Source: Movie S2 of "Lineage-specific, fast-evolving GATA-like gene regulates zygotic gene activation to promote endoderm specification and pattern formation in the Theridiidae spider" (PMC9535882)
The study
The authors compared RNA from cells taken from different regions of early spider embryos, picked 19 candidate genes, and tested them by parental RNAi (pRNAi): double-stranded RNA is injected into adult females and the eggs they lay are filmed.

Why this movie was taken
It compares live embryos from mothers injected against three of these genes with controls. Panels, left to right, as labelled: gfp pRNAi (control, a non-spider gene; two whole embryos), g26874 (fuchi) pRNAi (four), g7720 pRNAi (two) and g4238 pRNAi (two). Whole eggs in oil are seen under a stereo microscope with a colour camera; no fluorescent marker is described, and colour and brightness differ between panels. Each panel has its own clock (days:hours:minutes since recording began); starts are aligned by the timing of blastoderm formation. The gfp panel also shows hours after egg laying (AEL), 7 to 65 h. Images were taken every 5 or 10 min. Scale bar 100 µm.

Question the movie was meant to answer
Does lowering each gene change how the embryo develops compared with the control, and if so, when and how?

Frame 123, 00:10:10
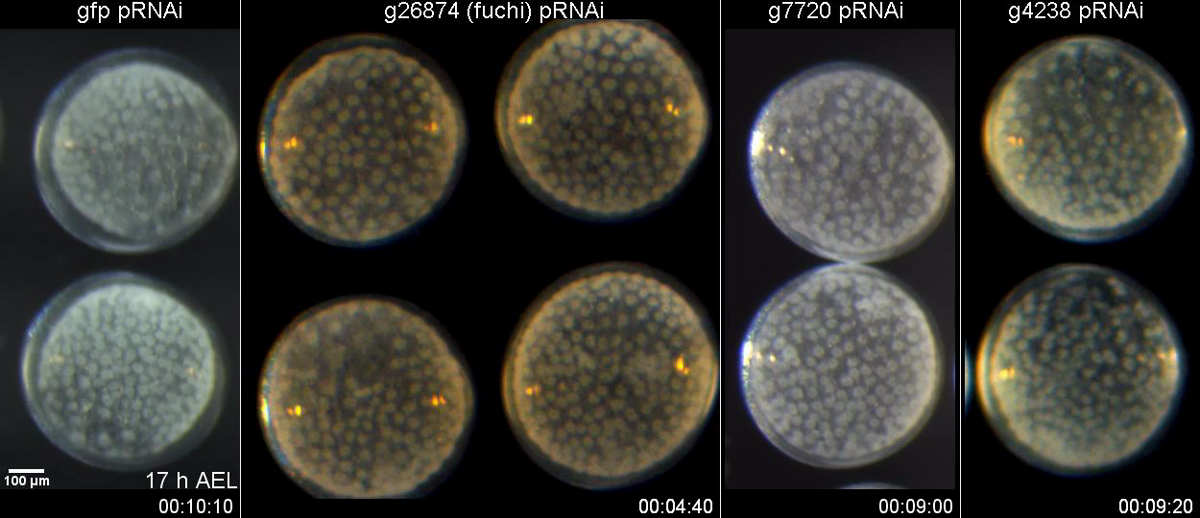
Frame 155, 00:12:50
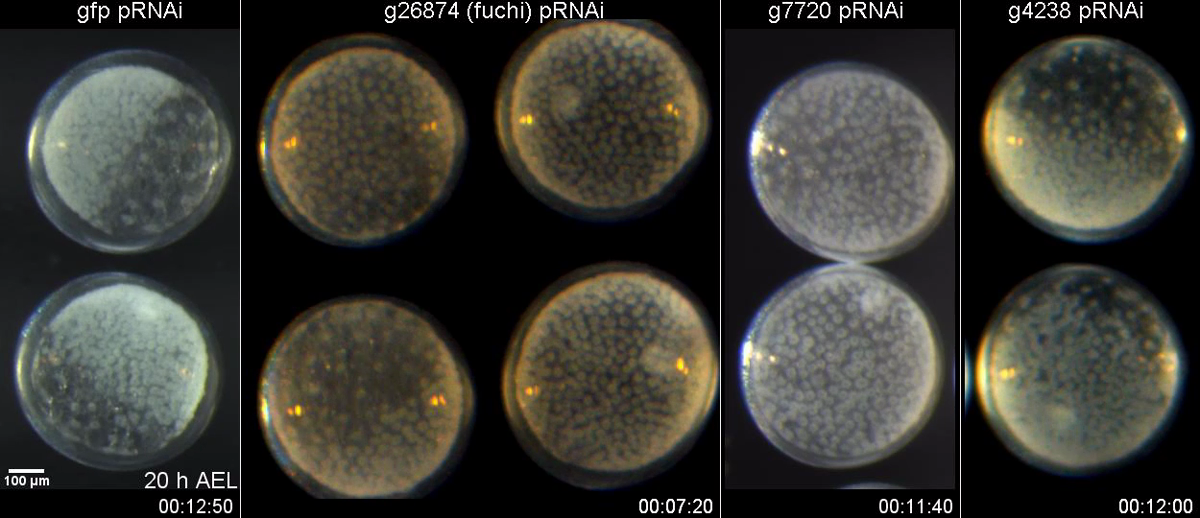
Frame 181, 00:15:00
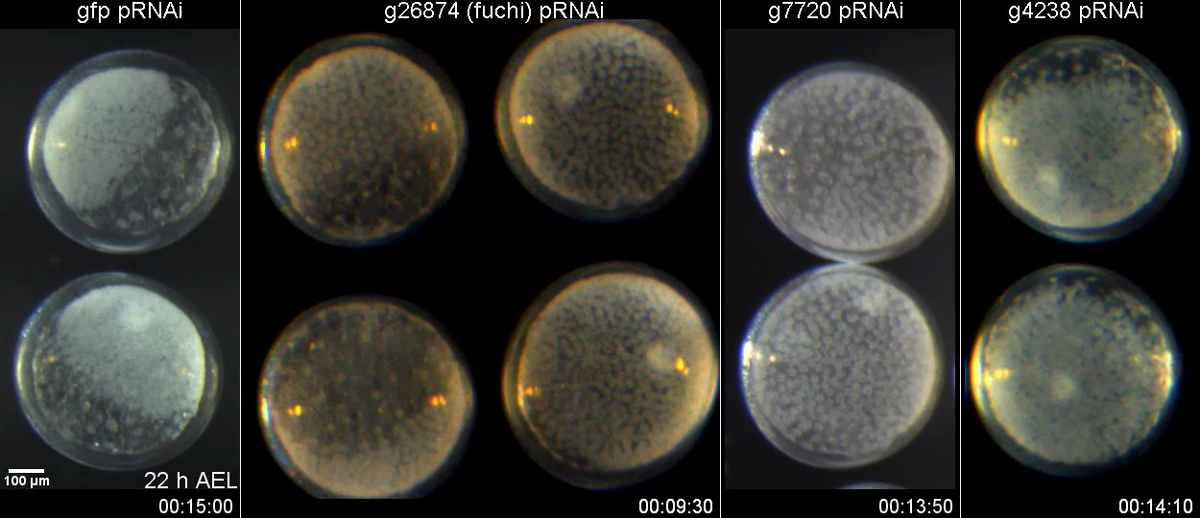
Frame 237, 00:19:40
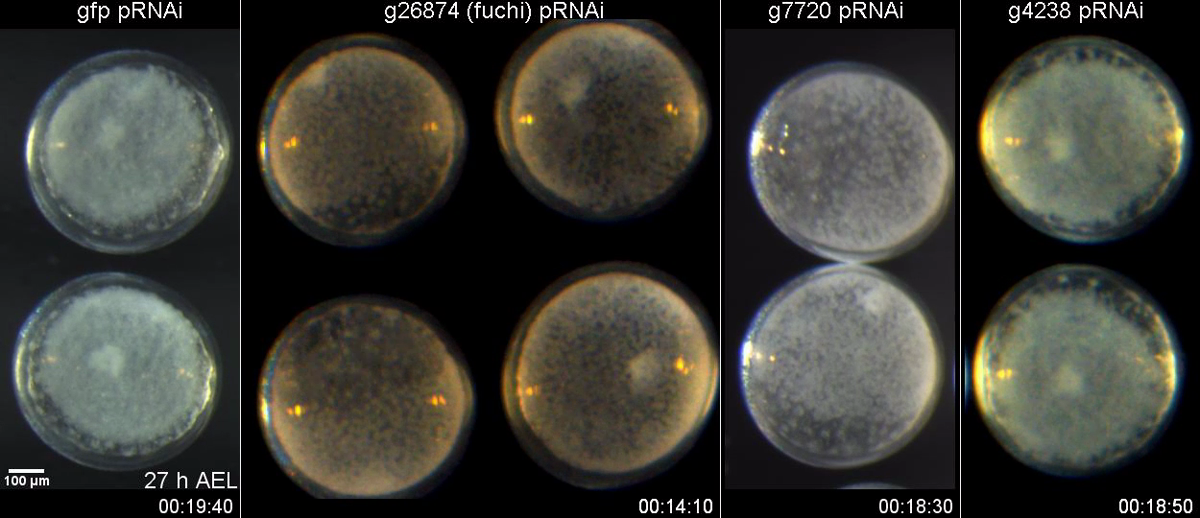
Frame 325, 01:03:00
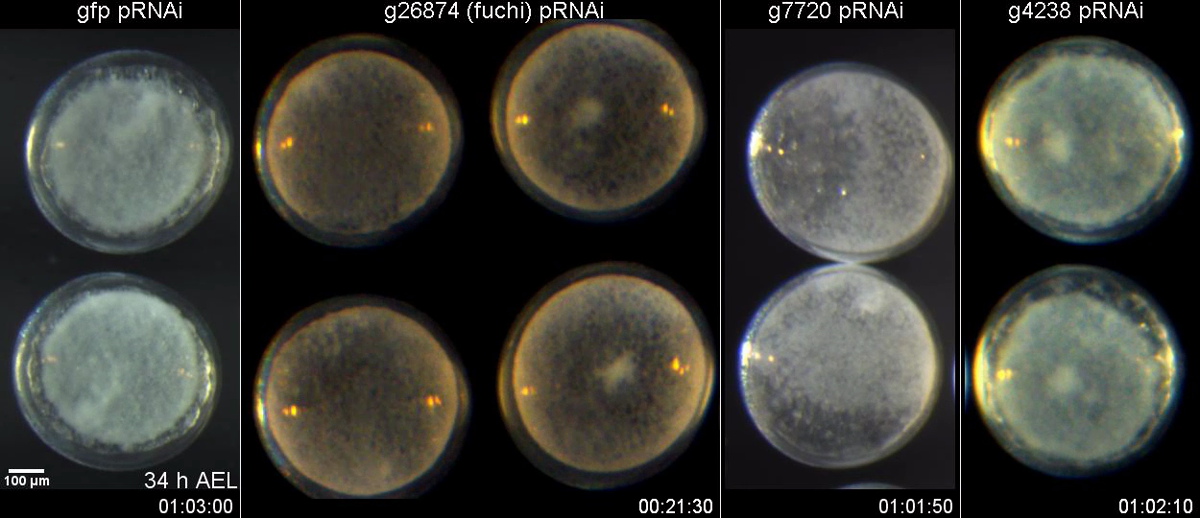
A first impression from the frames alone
A partly sorted germ disc loses its regional division. Frames show both left-hand fuchi embryos developing a dense side and a sparse yolky side. The sparse area then shrinks to a trace, without the surrounding ring of sparse cells seen around control and g4238 discs. Turning contributes, because a spot enters view at the opposite edge of the upper-left embryo. Inference: fuchi may be needed to hold cells in the compact disc state rather than to start sorting. Alternatively, the sparse cells keep dividing until the whole surface is uniformly fine, so the extraembryonic identity fails rather than the disc.

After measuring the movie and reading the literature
Spider germ disc starts forming, then spreads out
When the gene fuchi is knocked down, spider embryos begin to gather their cells into a compact disc on one side of the egg, but the edge is not held and the dense tissue spreads back over nearly the whole surface, which is the result that gave the gene its name in the source paper.

In the house spider, blastoderm cells condense into a dense germ disc and leave a sparse, yolky territory at the opposite pole. The first reader saw two fuchi knockdown embryos begin this sorting and then lose it. That is real, and plain in 2 of 4 fuchi embryos of this movie; the other two, seen with the pole in view, lose a sparse sliver at the limb. It repeats in the 1 fuchi embryo of Movie S3. Control and g4238 embryos, 2 of 2 each, and 3 of 3 wild types keep their sparse cells.

What limits the claim comes first. Division could not be tested, because the nuclei counts failed on tissue that is visibly getting denser. In the lower-left embryo, tissue moves mainly before frame 241, yet the patch goes on getting finer until about 325. Turning is also not negligible: the pole spot of the upper-left embryo shifts 6 degrees, but tissue beside it up to 17.

Even so, turning is not the explanation. In the upper-left embryo the dense edge advances 33 degrees between frames 201 and 301, and a tissue point that starts at the edge moves 29, while a point nearer the pole moves about half as far. The tissue is therefore stretching toward the sparse side. The spot-to-edge angle grows from about 88 to 104-110 degrees, and no dark territory is left at frame 325; undisturbed discs measure 55-79 degrees. The stage jump at frame 301 was corrected.

The best explanation is that condensation starts but its border is not stabilised, and the tissue spreads back. The movement is seen, with the edge measured in one embryo only. The cause is untested here. The paper's fixed embryos show no organised rim, weak hedgehog and forkhead expression, and cells over the abembryonic side. Failed fate at the rim and failure to hold the disc are probably two sides of one defect, so the reader's two alternatives need not compete; division or thickening in place may complete the loss.

None of this is new. The abstract says the movement toward disc formation was reversed, and the gene is named for it. The results say the embryos failed to stabilise the disc boundary, citing this movie, and the discussion proposes a shape-stabilising phase, which is the reader's inference. Figure S2 shows the disc defect with three non-overlapping dsRNAs. The score is therefore low; what I add is a check that turning is not the cause.

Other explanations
1. Turning hides the sparse side. For: turning is real, 6-17 deg in UL, and moves the rim across the view in gfp. Against: the edge moves about 33 deg, tissue stretches, 2 of 2 side views lose the patch and 2 of 2 pole views show no ring. About 4% as main cause.
2. Sparse cells divide until the surface is uniformly fine, i.e. extraembryonic identity fails. For: LL becomes fine at f241-325 with little tissue movement; tracked cells in S3 give small clusters; the endoderm/rim programme fails. Against as sole cause: in UL most of the edge advance is tissue movement. Division was not successfully measured. About 40% that it contributes, 12% as main cause. It need not compete with failure to hold the disc.
3. General sickness. For: the paper says the worst embryos later break down and leak yolk. Against: the change is organised, unlike g7720, whose 2 of 2 embryos keep a sparse area; three non-overlapping dsRNAs give the disc defect (Fig. S2). About 2%.

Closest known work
PMC9535882 (source, opened): same movie, same observation, same 'hold, not start' reading. Nothing is left as new except my turning check and one measured edge. PMC4982120 (Pechmann 2016, opened at passages): the normal disc forms by cell shape change, not by differing division; cytochalasin D makes stage-4 disc cells disperse; it differs in using drugs, and no fuchi-like knockdown was seen in the passages read. PMC9411422 (virtual spider embryo, opened at passages): models disc contraction by different mechanics of embryonic and abembryonic cells; no fuchi passage found. PMC9574639 (extraembryonic tissue review): title and opening only.

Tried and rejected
Dark-area fraction: confounded by curved shading. First streak correlation: aliased at f141-181; redone with frame-by-frame tracking and overlay. Steepest-edge finder: caught limb shading in several frames. Mid-level edge for LL: unstable. Tracked points in LL merge near the border, so exact strain there is not given. Nuclei counts in four windows: failed the positive control. Mean position of coloured markers in Movie S3: 148 to 128 to 193 px, the right pattern, but the set of tracked cells changes. The lower gfp axis in checks was rough and is replaced by a check.

